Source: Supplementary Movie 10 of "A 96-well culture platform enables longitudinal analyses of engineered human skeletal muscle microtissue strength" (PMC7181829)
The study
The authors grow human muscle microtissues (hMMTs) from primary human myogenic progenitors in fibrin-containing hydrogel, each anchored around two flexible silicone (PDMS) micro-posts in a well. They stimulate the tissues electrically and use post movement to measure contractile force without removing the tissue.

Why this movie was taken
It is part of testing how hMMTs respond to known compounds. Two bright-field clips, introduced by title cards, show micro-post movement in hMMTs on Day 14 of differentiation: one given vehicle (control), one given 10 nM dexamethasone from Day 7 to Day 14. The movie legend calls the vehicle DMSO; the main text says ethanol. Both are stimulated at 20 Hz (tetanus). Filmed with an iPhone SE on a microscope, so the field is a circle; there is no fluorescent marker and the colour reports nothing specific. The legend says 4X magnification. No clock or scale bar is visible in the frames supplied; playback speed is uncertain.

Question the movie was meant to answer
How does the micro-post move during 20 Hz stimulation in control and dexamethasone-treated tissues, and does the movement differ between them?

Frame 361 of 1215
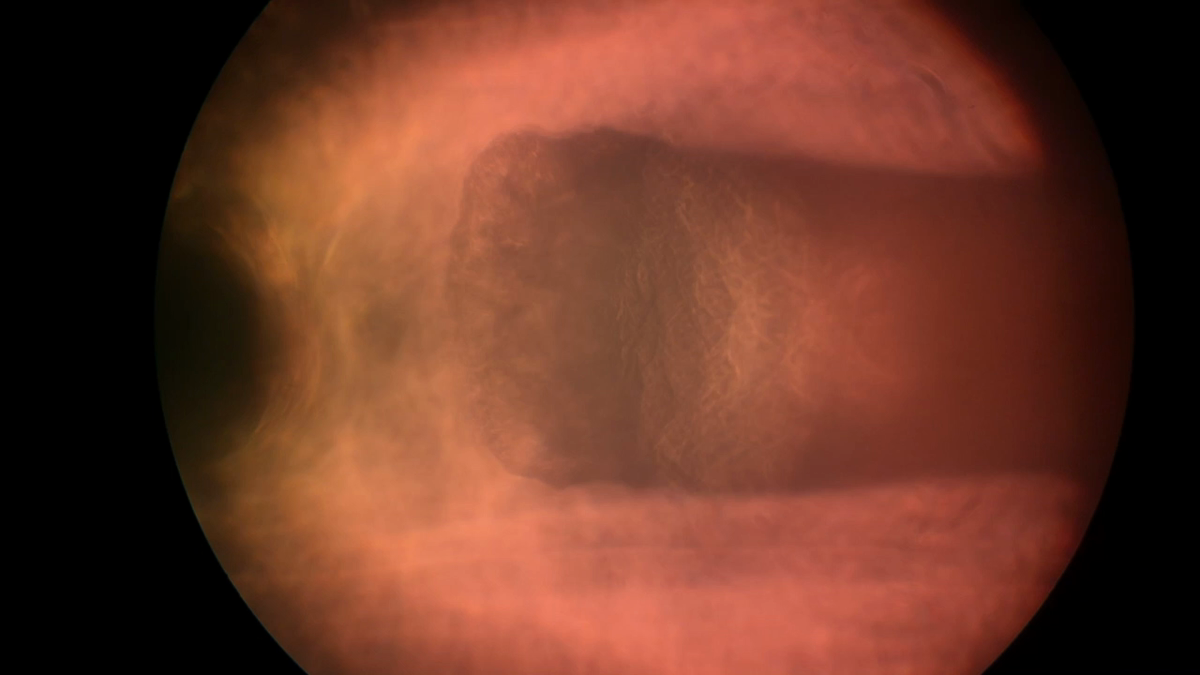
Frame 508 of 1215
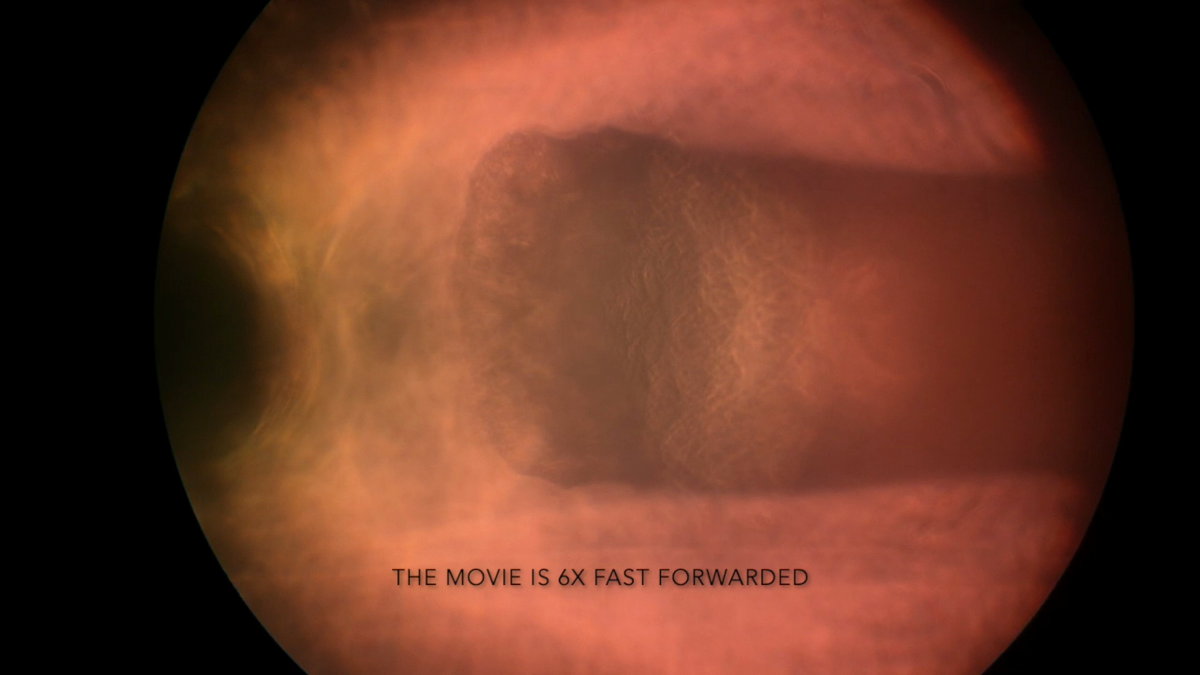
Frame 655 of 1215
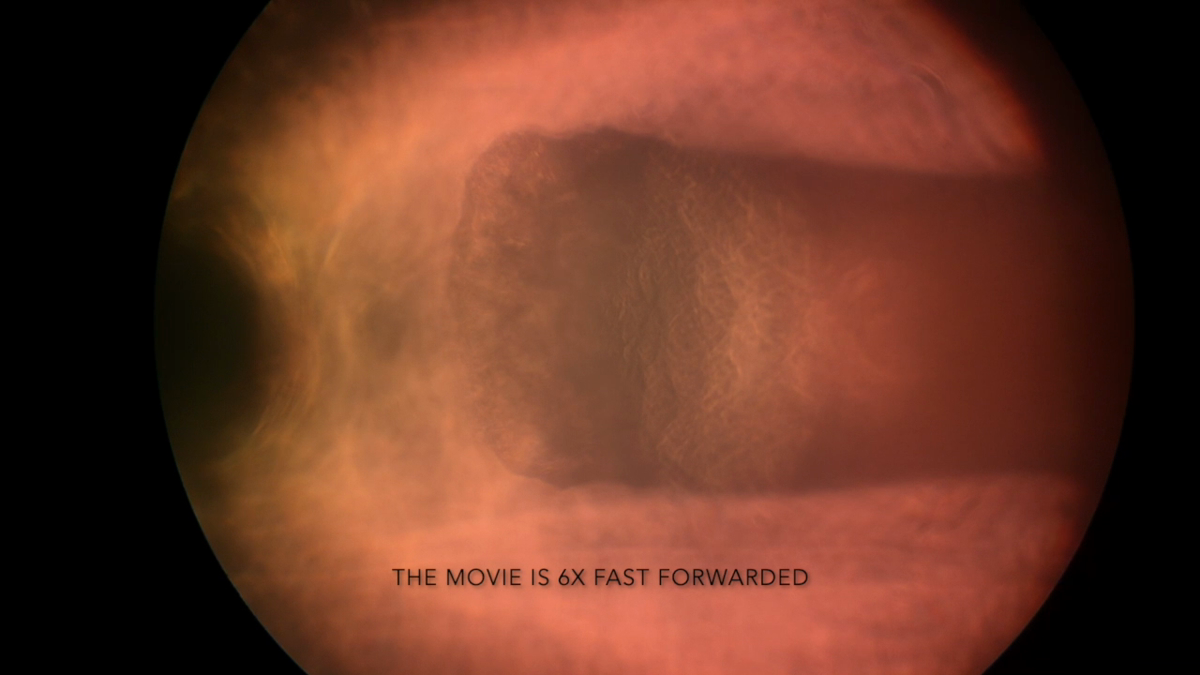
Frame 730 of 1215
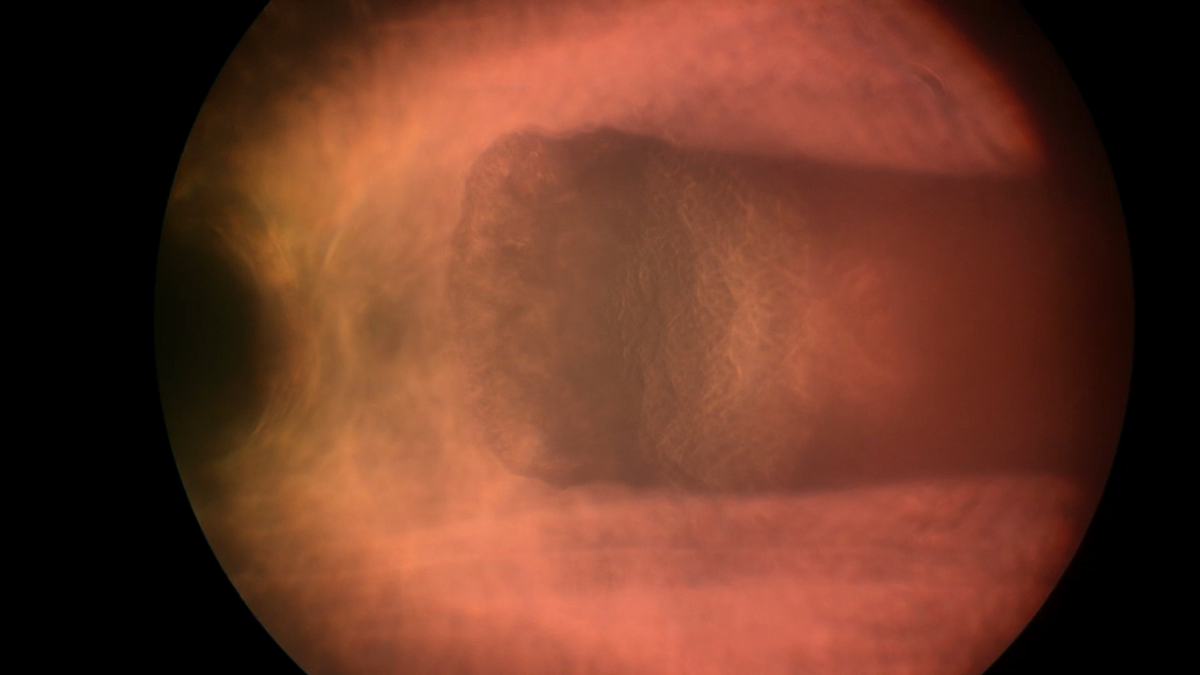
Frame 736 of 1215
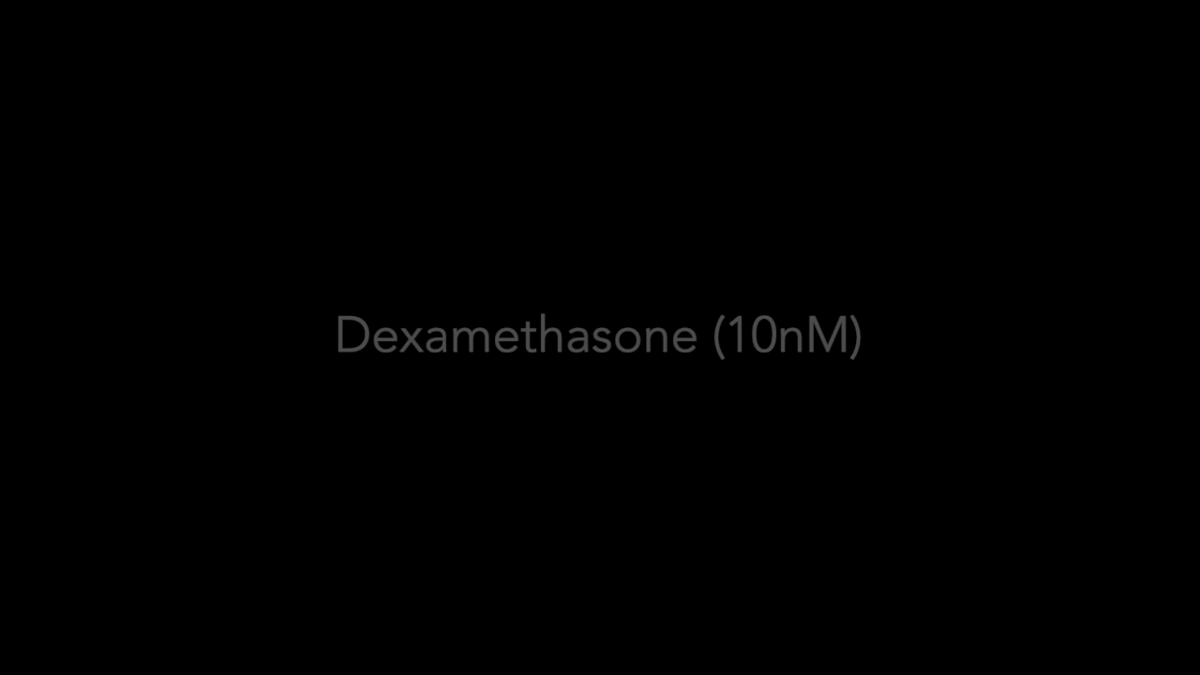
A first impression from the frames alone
A week of 10 nM dexamethasone goes with post travel about a quarter of the control's from the very first train. Earlier notes measured about 4.8% of post width in the control's first bout and about 1.0% in the treated tissue's. The two first bouts were held for about the same time (near 21 frames), so this gap does not come from a longer pull. It is several times larger than the decline within either clip. The treated muscle still starts, holds and recoils on cue, so the deficit is probably in starting capacity to pull or in force transmission, not in staying power. A loss this large at a nanomolar dose, after probably much of the fusion, is notable because low-dose dexamethasone has been reported to help other engineered muscle. One tissue per condition cannot show that the ratio is typical.

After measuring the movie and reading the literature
Steroid-treated engineered muscle pulls four times less
In one pair of clips, lab-grown human muscle given a low dose of the steroid dexamethasone for a week bent its rubber post only about a quarter as far as one untreated muscle from the first stimulus onward, which is the weakening the authors set out to show and already plotted in many tissues.

Muscle grown between two rubber posts bends them when it contracts, so post travel reads out force. Here one tissue had vehicle, one had 10 nM dexamethasone from Day 7 to 14, and each contracted five times.

What the movie cannot settle comes first. It holds one tissue per condition, no other movie contains the drug, and donor, seating height, stimulus and post stiffness of these wells are unknown. Cause in this pair is therefore untested.

The observation is right. First-contraction travel was 16.8 px in the control and 4.2 px in the treated tissue, and the ratio is 0.25-0.27 in 5 of 5 contractions. Background and pre-stimulus noise are small. The treated post is imaged about 20% larger; per post width the values are 4.75% and 0.98%, ratio 0.21. The first pulls were not equally long, about 27 against 21 frames, but both tissues rise at the same relative pace, so duration does not make the gap.

Several measurements count against trusting one pair. Untreated donors differ over six-fold in Day 14 force and posts two-fold in stiffness (Fig 3c,e). Vehicle clips in four movies span two-fold, and gemcitabine, reported as ineffective, gives 0.69 and 1.7 times control. The treated clip is still the lowest of nine measured, but 'a quarter' should not be generalised. The first reader's reading that staying power is spared is only weakly backed: absolute peaks fall to 86-87% in both clips, within the other clips' range, so no extra fatigue is seen.

The paper already answers the question. It states that 10 nM dexamethasone causes contractile weakness, citing this movie, and Fig 5c plots force at about 0.15 of vehicle in at least eight tissues from three donors, the average of five maximum displacements converted to force. Seating height, the reader's refuting test, did not change after dexamethasone in six tissues from two donors, though not in this well and at 100 nM.

On mechanism, Fig 5b shows thinner myotubes at this dose, which makes reduced starting capacity plausible. Squared diameter predicts about 0.41 of control area per myotube, so thinning alone may not suffice, but fibre number and force per area under the drug are untested.

Steroid weakening of engineered muscle is known elsewhere; the nearest paper opened, PMC8332579, finds it at micromolar doses with force falling more than area. I found no open engineered-muscle force study showing benefit at low dose. Verdict: real, expected and already in the source paper.

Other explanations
1) Different donors or ordinary tissue scatter (about 12% as main cause). AGAINST MY READING: Fig 3e donor means at Day 14 run from about 67 to about 440 uN, over six-fold, with no drug (my reading), more than the four-fold gap here; whether the two clips share a donor was not found in the passages read. Single clips of gemcitabine, reported as without effect, are 0.69x (32 uM) and 1.7x (320 uM) of their control, and four vehicle clips span two-fold. FOR THE DRUG: Fig 5c is normalised to vehicle and replicated, and this treated clip is the lowest of nine. 2) Treated tissue lower on its post (about 3%): not seen in this well; Supplementary Fig 3c,d shows no change after dexamethasone (100 nM per text), points about 1600-1730 um, n = 6 from 2 donors; that range looks too small for a four-fold change (inference). It has no 10 nM group. 3) Post stiffness (about 1% alone): text calls variation minimal, but Fig 3c posts at 1:15 span about 1.8-3.6 uN/um, two-fold; it could inflate the gap, not make it alone. 4) Weaker stimulation of that well (about 3%): electrodes are inserted well by well (setup in Supplementary Fig 6); not excluded for one clip. 5) Zoom (<1%): treated post is imaged about 20% larger, so correcting widens the gap.

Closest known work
PMC7181829 (source, opened): same movie, dose, days and readout, reports and plots the result; nothing of the main claim is left as new. PMC8332579 (opened): engineered muscle, 24 h dexamethasone, tetanic force down about 40, 65 and 70% at 40, 80 and 100 uM with myotube area down 31-37%; same direction and same excess of force loss over area loss; differs in dose and time. PMC11073513 (opened): human bioengineered muscle, dexamethasone (100 uM used), force and diameter down, fatigue up, receptor to nucleus; differs in dose and in fatigue. PMC5590463 (opened): 100 uM for 24 h reduced force, atrogin-1 and MuRF-1 up. The first reader's statement that low-dose dexamethasone has helped other engineered muscle was searched for; no engineered-muscle force paper showing it turned up in the open set, which does not show that none exists. PMC7889929 (abstract opening only) reports dexamethasone promoting mouse muscle regeneration.

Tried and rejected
Rejected as cause of the gap: drift, region choice, zoom, longer hold, fatigue. Not rejected: donor difference, stimulation, stiffness contribution. Dropped claim: that the treated tissue keeps its staying power better (84% v 79%). Fifth-to-first peak ratios in the other clips computed from a check are 0.90 and 0.94 (S11), 0.64 (S12 control), 0.76, 0.81 and 0.85 (S13), with S10 at 0.87 and 0.86 on the same absolute-peak measure, so the difference disappears. Failures: first tracking script crashed, first width script crashed; fixed-window tracking failed on the IGF-1 clip, frame-to-frame tracking recovered about 80 px, 18% of width, about 3.4 times its control against about 2 in Fig 5c. The method sees gains as well as losses, and single clips can overstate group means.

